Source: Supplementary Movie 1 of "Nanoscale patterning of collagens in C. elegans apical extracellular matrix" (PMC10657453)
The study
The authors examine three collagens, BLI-1, BLI-2 and BLI-6, of the cuticle, the layered extracellular matrix covering the worm's skin. Mutations in their genes make the adult cuticle blister. The authors tag the proteins at their own genes and image where they are during development and in adults.

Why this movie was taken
It follows BLI-1 while the adult cuticle is being made, in the fourth (last) larval stage, L4. The worm carries the bli-1(ju1789) knock-in, which adds the fluorescent protein mNeonGreen to BLI-1. It was anaesthetised with levamisole and imaged live by confocal microscopy; for such movies one focal plane was typically selected from each z-stack. Single panel, inverted grayscale: darker means more BLI-1::mNG signal. The printed clock runs from 00:00 to 01:10; although labelled min, it reads as hours:minutes, i.e. 70 min. The 29 frames fit 2.5 min intervals, as in the methods; the movie description says 2 min. The sample moves somewhat during filming. Scale bar 5 µm.

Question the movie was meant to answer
How is BLI-1 distributed in the cuticle during L4, and does its distribution or brightness change over time?

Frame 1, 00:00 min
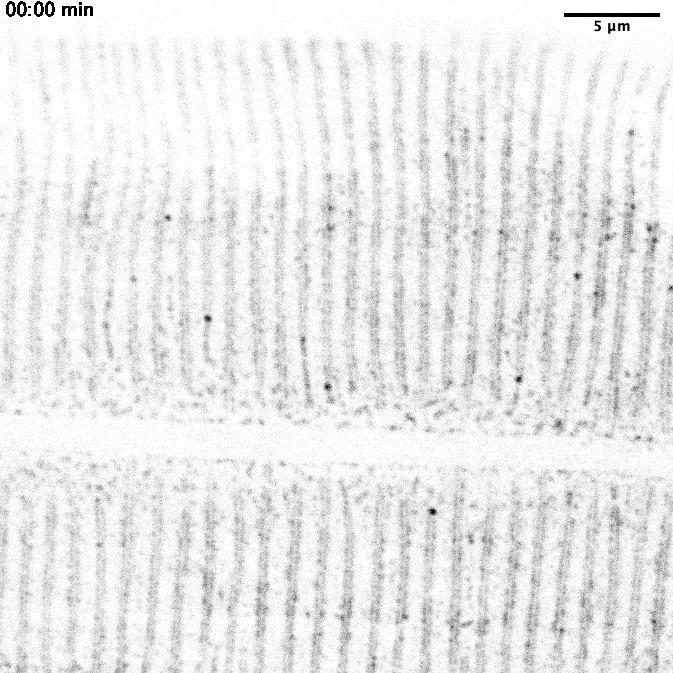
The epidermis of this L4 worm is building the adult cuticle beneath the larval one. The large syncytium hyp7 covers most of the body, and a row of seam cells runs along each flank. These cells secrete collagens apically, where they assemble into a layered matrix with circumferential ridges (annuli) separated by furrows. In the adult, BLI-1 is known from struts, tiny pillars that join the cortical and basal layers across a fluid-filled middle layer; without them the layers separate and blister (PMC11304992). The movie tests how BLI-1 reaches that pattern and whether it accumulates.

At the start, BLI-1::mNG already follows the annular period, in faint, grainy circumferential bands about 1.3 µm apart. Other work places BLI-1 in furrow-flanking bands before it condenses into struts (PMC13705611), so each band probably straddles a furrow. The bands stop on either side of a BLI-1-poor strip about 2 µm wide, probably the cuticle over the seam: in the study's BLI-2 movie, a strip in this position carries three lengthwise stripes, as adult alae would. Bordering it, BLI-1 lies in disordered flecks. On the broader flank, about 12 µm from the seam, bands over half the field fade almost to background, either because BLI-1 is scarce there or because that cuticle is out of focus. Regular rows of strut-like dots are not evident, so BLI-1 has probably been positioned before being condensed. The few intense spots could be secretory vesicles, aggregates or early struts; one frame cannot say.

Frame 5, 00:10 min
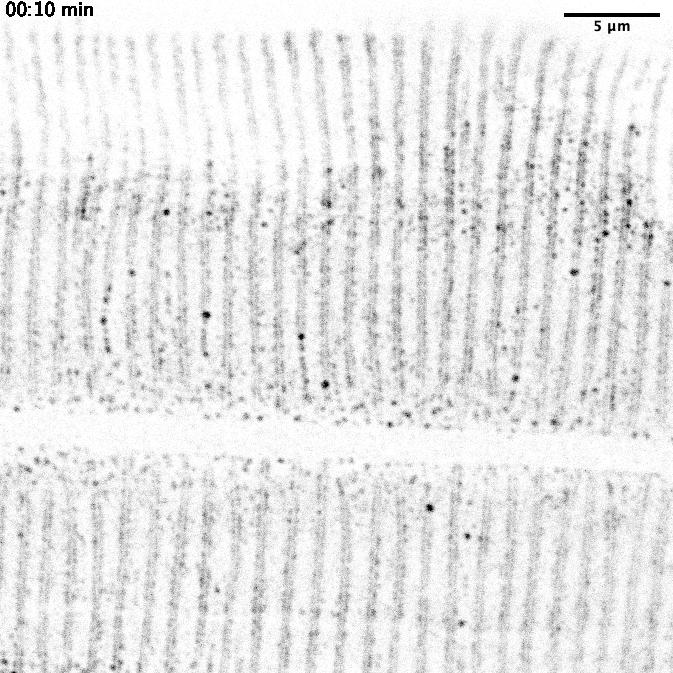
BLI-1 is beginning to condense from diffuse bands into discrete puncta, probably the first stage of strut assembly. The change builds up progressively over the ten minutes and is patchy. It is strongest beside the seam, where the disordered flecks round up into separate dots, and in a zone farther out on one flank, where beads appear along the bands and some between them. Elsewhere the bands stay continuous, and their spacing is unchanged.

Two short streaks resolve into beads in place, which suggests that BLI-1 already in the matrix is gathering locally. Newly secreted protein is probably adding to it: on the broader flank the mean signal rises by roughly 10–40%, and the cuticle between dots darkens too, which redistribution alone would not do. On the opposite flank the mean is flat or falls, most at one end, so changing focus also affects brightness and the rise cannot be assigned to secretion with certainty. Focus drift could sharpen some dots, but would less easily explain streaks breaking up.

The intense spots from the start keep their positions relative to the bands, apart from shared sample drift, so mobile secretory vesicles now look unlikely; anchored aggregates or early struts fit better.

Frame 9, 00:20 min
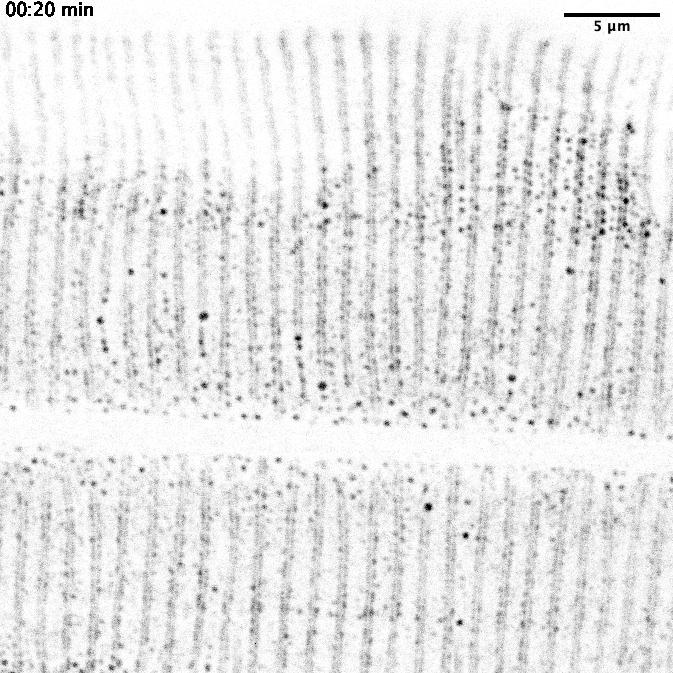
BLI-1 keeps condensing at fixed sites, and the puncta now begin to line up, a step closer to the strut rows of the adult. In the patchy zone on one flank, loose grains sharpen gradually into distinct dots roughly 0.6 µm apart. They form files along the bands, with additional short files in the gaps between them. Many dots were already faintly present at the same places and simply became more intense, so most sites probably capture BLI-1 rather than travel.

Beside the seam, separate dots stand out on both sides but remain scattered. On the broader flank's border the faint matrix between them pales while the dots darken, and the mean signal there hardly changes. That is what local gathering of matrix BLI-1 predicts, although bleaching could also pale the matrix and some secretion may continue. The dots are least aligned where the annular bands are weakest, so the annular template probably guides alignment; this is a correlation only.

Most bands farther from these areas are still nearly continuous, so assembly is locally staggered rather than synchronous. Focus may accentuate the contrast, but the steady sharpening of the same dots favours real condensation. The seam strip stays BLI-1-poor.

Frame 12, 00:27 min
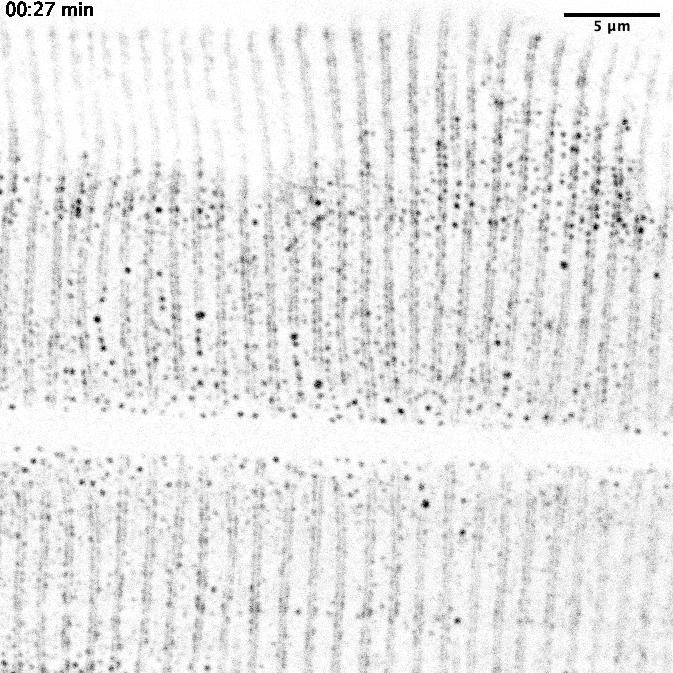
BLI-1 keeps condensing within a nearly fixed pattern, but more slowly than before. In the patchy flank zone, the strut-like dots keep their neighbours and spacing as the worm drifts slightly. Short files between bands fill in a little, and a few bands look like paired rows of dots. Adult BLI-1 struts form three circumferential rows per annulus, two flanking the furrows and a more variable central one (PMC11529277), so the paired rows probably straddle a furrow and the files between bands probably run along annulus centres. Between this zone and the seam, at least one faint grain grows steadily into a distinct spot in place, which again fits local capture rather than travel.

Dots also concentrate in a strip parallel to the seam, about 12 µm away, with a matching cluster at a similar distance on the opposite flank. The strip ends abruptly against the pale zone beyond it, and that edge holds its place in the worm. The study's BLI-2 movie shows a similar edge about 11 µm out, so this is more likely an anatomical border than an accident of focus. It may be the muscle edge, since only the epidermis over muscle carries hemidesmosomes (PMC10010689), but no muscle marker is present.

Total BLI-1 shows no clear rise in this interval. Some intense spots pale along with part of the opposite flank, probably through focus, so their fading is not evidence of disassembly.

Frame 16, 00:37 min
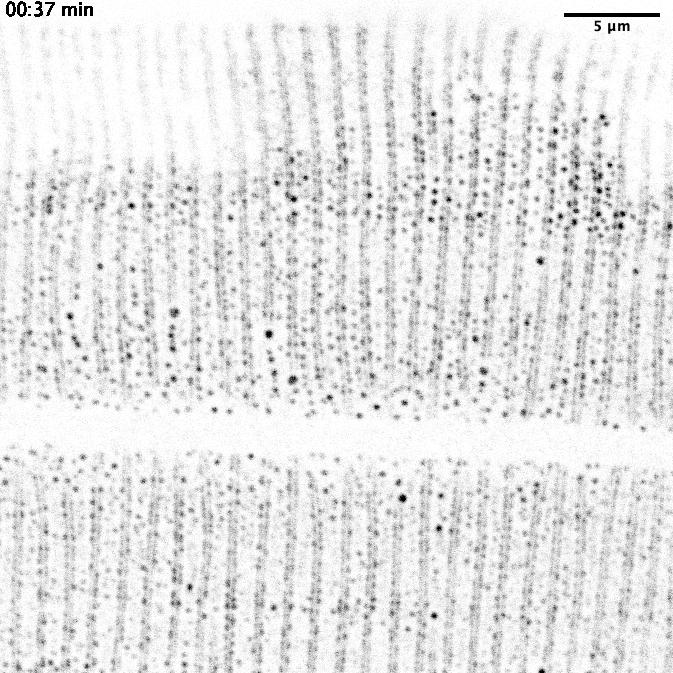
BLI-1 condensation is now spreading into cuticle that had lagged, so strut assembly is becoming more widespread without yet being synchronous. On both flanks, many smooth bands turn grainy or split into paired rows of dots, and faint dots fill the gaps between bands. Along the outer flank, BLI-1 bands also begin to appear in what was the pale zone, starting at the end next to the patchy zone. The band spacing holds, so the annular template still seems to set the layout.

Most dots keep their neighbours, as the small arc beside the seam shows, but not all are fixed. In a dark file near the seam, two dots about 0.4 µm apart at 00:27 close up and form one larger, round, darker dot by 00:37. Nearby dots stay separate, so blur does not explain it. Some young assemblies can therefore still shift and fuse, perhaps because they are not yet bound into both cuticle layers.

The latest gain in sharpness coincides with a sample shift of about 1 µm, so better focus may exaggerate the spread, particularly on the opposite flank. More dots are visible, but continuous bands persist between them, so redistribution and modest new secretion both remain possible. The seam strip remains BLI-1-poor.

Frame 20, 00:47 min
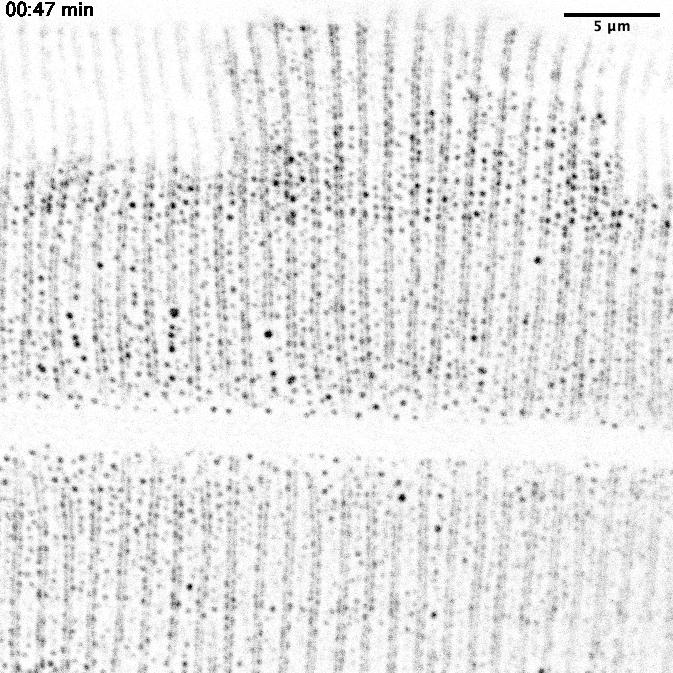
BLI-1 keeps packing into puncta at established sites, while the pattern also extends farther along the outer flank. There, bands and dots appear in about one or two more annuli of the zone that had been nearly blank, next to the part already filled. Because the neighbouring cuticle fills first, assembly may be spreading along the body, though a moving focal plane could look similar. On the rest of the broader flank, more bands read as paired rows of fine dots, and the short files between them are easier to follow. The strip about 12 µm from the seam fills in along more of its length.

A trio of dots in one inter-band file and the cluster a few annuli away keep their arrangement throughout, so these strut-like assemblies stay anchored for at least ten minutes, as expected if they are bound into the matrix.

Dots sharpen toward one end of the field on both flanks, while bands and dots pale toward the other, including part of the earlier patchy zone. That opposed change suggests the body is tilting through the focal plane, so neither regional gain of BLI-1 nor disassembly can be inferred. A rise in total BLI-1 in this interval remains unproven. The seam strip still excludes it.

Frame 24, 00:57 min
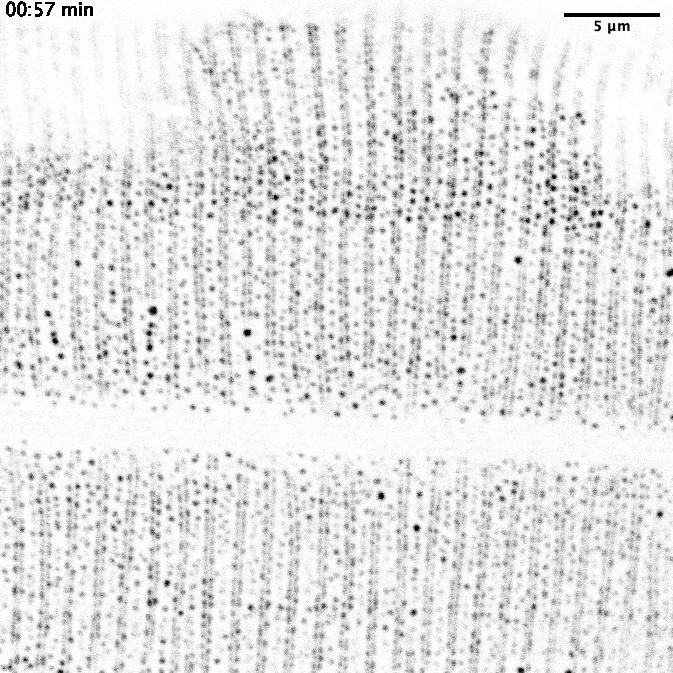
BLI-1 is now organised into strut-like puncta across most of the visible cuticle, and this interval mainly extends and refines that layout. On both flanks, more bands separate into two closely spaced rows of fine dots, about 0.4 µm apart, with another file in the gap between neighbouring bands, an arrangement approaching adult strut rows. In the strip parallel to the seam, inter-band dots darken gradually, consistent with continued BLI-1 capture at existing sites. The pale zone beyond the strip shrinks by a further two annuli or so as bands and dots appear along its border.

The end of the field that had paled now shows crisp dots again on both flanks, most abruptly around 00:55. So quick a recovery fits a return toward focus, supporting the earlier tilt explanation and arguing against disassembly; some of those dots probably existed already. Meanwhile, a dense cluster in the strip pales slightly without losing its arrangement.

Beside the seam, the arc keeps its geometry while the worm shifts, so most assemblies remain anchored. In one dark file, however, two dots that have been drawing together now nearly touch as one oblong dot. BLI-1 is still absent over the presumed seam, and redistribution cannot yet be separated from new secretion.

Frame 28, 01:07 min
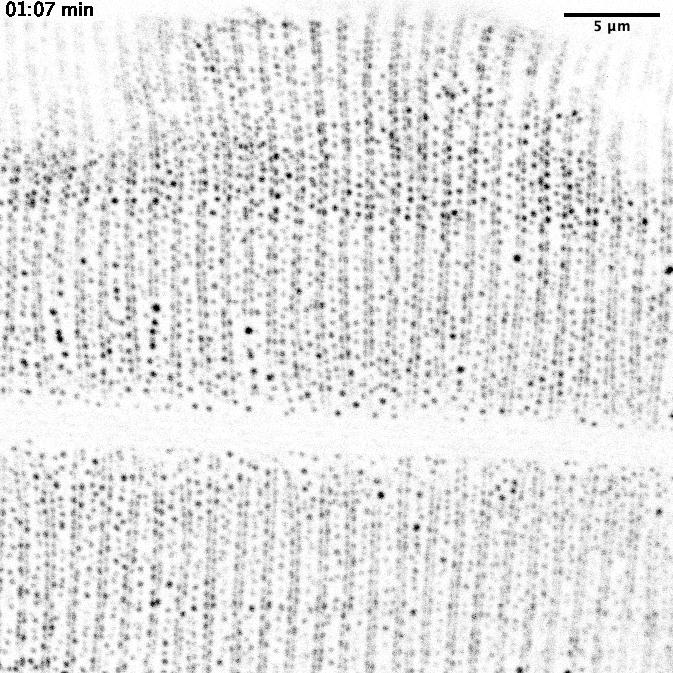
BLI-1 continues to refine into strut-like puncta, with no new pattern emerging. In the strip parallel to the seam and just beyond it, dots become more distinct over most of the interval. Paired rows along the bands and single files between them extend farther from the seam, and a hazy patch largely resolves into dots by the end. The filled region also advances along the outer flank into what remains of the pale zone, where faint bands come first and dots follow. This probably reflects late local condensation in cuticle that lagged, although changing focus at the flank's edge may contribute.

The intense spots, the arc beside the seam and a small cluster on the opposite flank keep their geometry, as expected for matrix-anchored assemblies. That flank sharpens toward one end and pales toward the other, again fitting tilt rather than disassembly.

Mean signal in the well-focused parts of both flanks changes little over these ten minutes, even as dots grow more distinct. Whatever BLI-1 is still being added, the main change now is probably in how it is packed.

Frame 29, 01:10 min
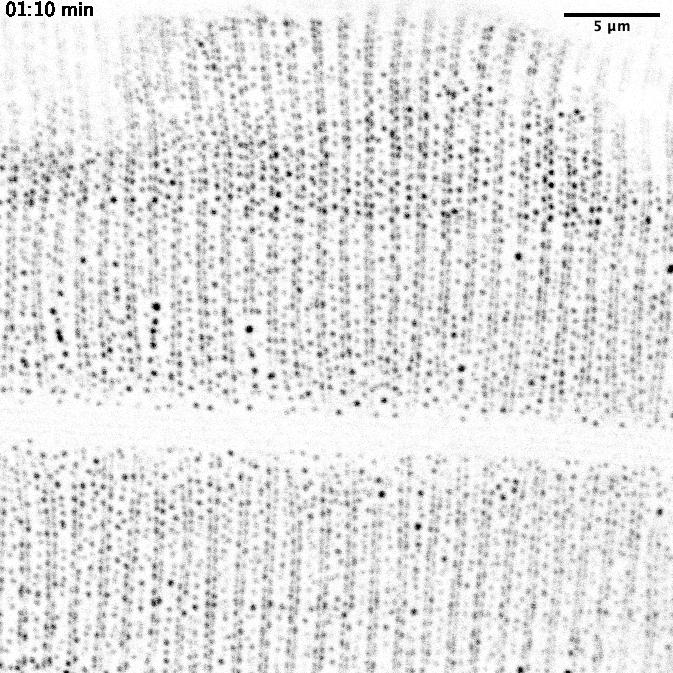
BLI-1 holds its layout over these last 2.5 minutes, which suggests that most strut-like assemblies are already fixed in the new cuticle. The intense spots, the short inter-band files and the trio at the flank's edge keep their neighbours while the cuticle shifts by only about 0.1 µm. In the strip parallel to the seam, some dots in the paired rows look slightly darker and crisper, but so small and brief a gain could be focus as easily as further BLI-1 capture.

Across the movie, BLI-1 has gone from mostly continuous circumferential bands to paired rows of puncta with files between them, while the band spacing and the BLI-1-poor presumed seam strip persisted. Dots that could be followed from 00:20 moved mostly less than 0.15 µm against their neighbours, with rare fusions. Mean signal ended about 10–70% higher over most of the broader flank and about 30% higher at one end of the other, but unchanged beside the seam and lower where focus wandered. BLI-1 therefore probably accumulated as well as redistributed, though one focal plane cannot prove it. Along a file, dots lie about 0.6 µm apart, closer than the 0.77 µm reported for adults (PMC11529277), so growth may later spread them. Some bands remain hazy, so strut assembly is probably unfinished, though out-of-focus cuticle would look similar.

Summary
The epidermis, mainly the hyp7 syncytium, secretes collagens apically, and they assemble into a new adult cuticle patterned by annuli and furrows. In adults, BLI-1 is known from struts that hold the cortical and basal layers together. Here BLI-1::mNG begins (00:00) in nearly continuous circumferential bands about 1.3 µm apart, probably straddling furrows, as other work places BLI-1 in furrow-flanking bands before struts form (PMC13705611). Disordered flecks border a BLI-1-poor strip, presumably over the seam. By 00:10–00:20 BLI-1 gathers into puncta beside that strip and in a zone about 12 µm away. By 00:37 condensation reaches cuticle that had lagged, and many bands resolve into paired rows with files of dots between them, matching the three strut rows per annulus of adults (PMC11529277). From about 00:30 to 01:10 a nearly blank zone on the outer flank also fills along the body. Most dots keep their neighbours while the worm drifts, so these probable struts are anchored, although a few neighbouring dots fuse. The likeliest process is local capture of BLI-1 at fixed sites within an annular template, probably with added secretion early on.

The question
The movie answers the distribution question clearly for this stage and region. BLI-1 starts in annular bands (00:00), becomes patchily punctate (00:20), and then forms paired rows with intervening files (00:37–01:10), while staying scarce over the presumed seam. Brightness is answered in part. Individual puncta darken, reaching half their final contrast at about 10 minutes beside the seam on the broader flank and 20–35 minutes elsewhere. Mean signal rises by about 10–70% over most of the broader flank, with much of the gain in the first 10 minutes, and after that the faint matrix between dots pales. That fits early addition followed by redistribution, but focus drift, tilt and possible bleaching prevent a firm total. The movie covers 70 minutes of one worm, so it shows neither BLI-1's first appearance nor the finished adult pattern. Without a furrow or strut marker, the rows' exact position and the puncta's identity as struts remain inferred.

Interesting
Some puncta grow by fusion. In a dark file near the seam, two dots about 0.4 µm apart at 00:20 close up and become one of the darkest dots by 00:37; a second pair draws together more slowly, until about 00:55. Young struts may therefore be mobile before they are tied into both layers. Confidence in the first fusion is high, but its generality is unknown, since most dots do not move. Photoconverting BLI-1 and tracking puncta through full z-stacks would separate fusion, redistribution and new secretion.

Beside the seam, puncta form first but stay scattered (00:10–01:10). Condensation may therefore not need the annular template, whereas alignment does. The scatter is clear, but its cause is uncertain. Imaging BLI-1 with a furrow collagen, and in furrow-collagen mutants such as dpy-7, would test this; the model predicts disordered puncta everywhere. Another furrow-flanking collagen, COL-63, does become dispersed puncta in dpy-3 mutants (PMC13705611).

A strip about 12 µm from the seam condenses early (00:20), remains among the densest regions (01:10), and ends abruptly at the zone that fills last. The study's BLI-2 movie has a similar edge about 11 µm out, which favours anatomy over focus. Underlying muscle or its attachments might delay or reshape assembly beyond that line. Confidence is moderate for a border and low for muscle as its cause. Co-imaging muscle or hemidesmosome markers in surface-flattened projections would test it.

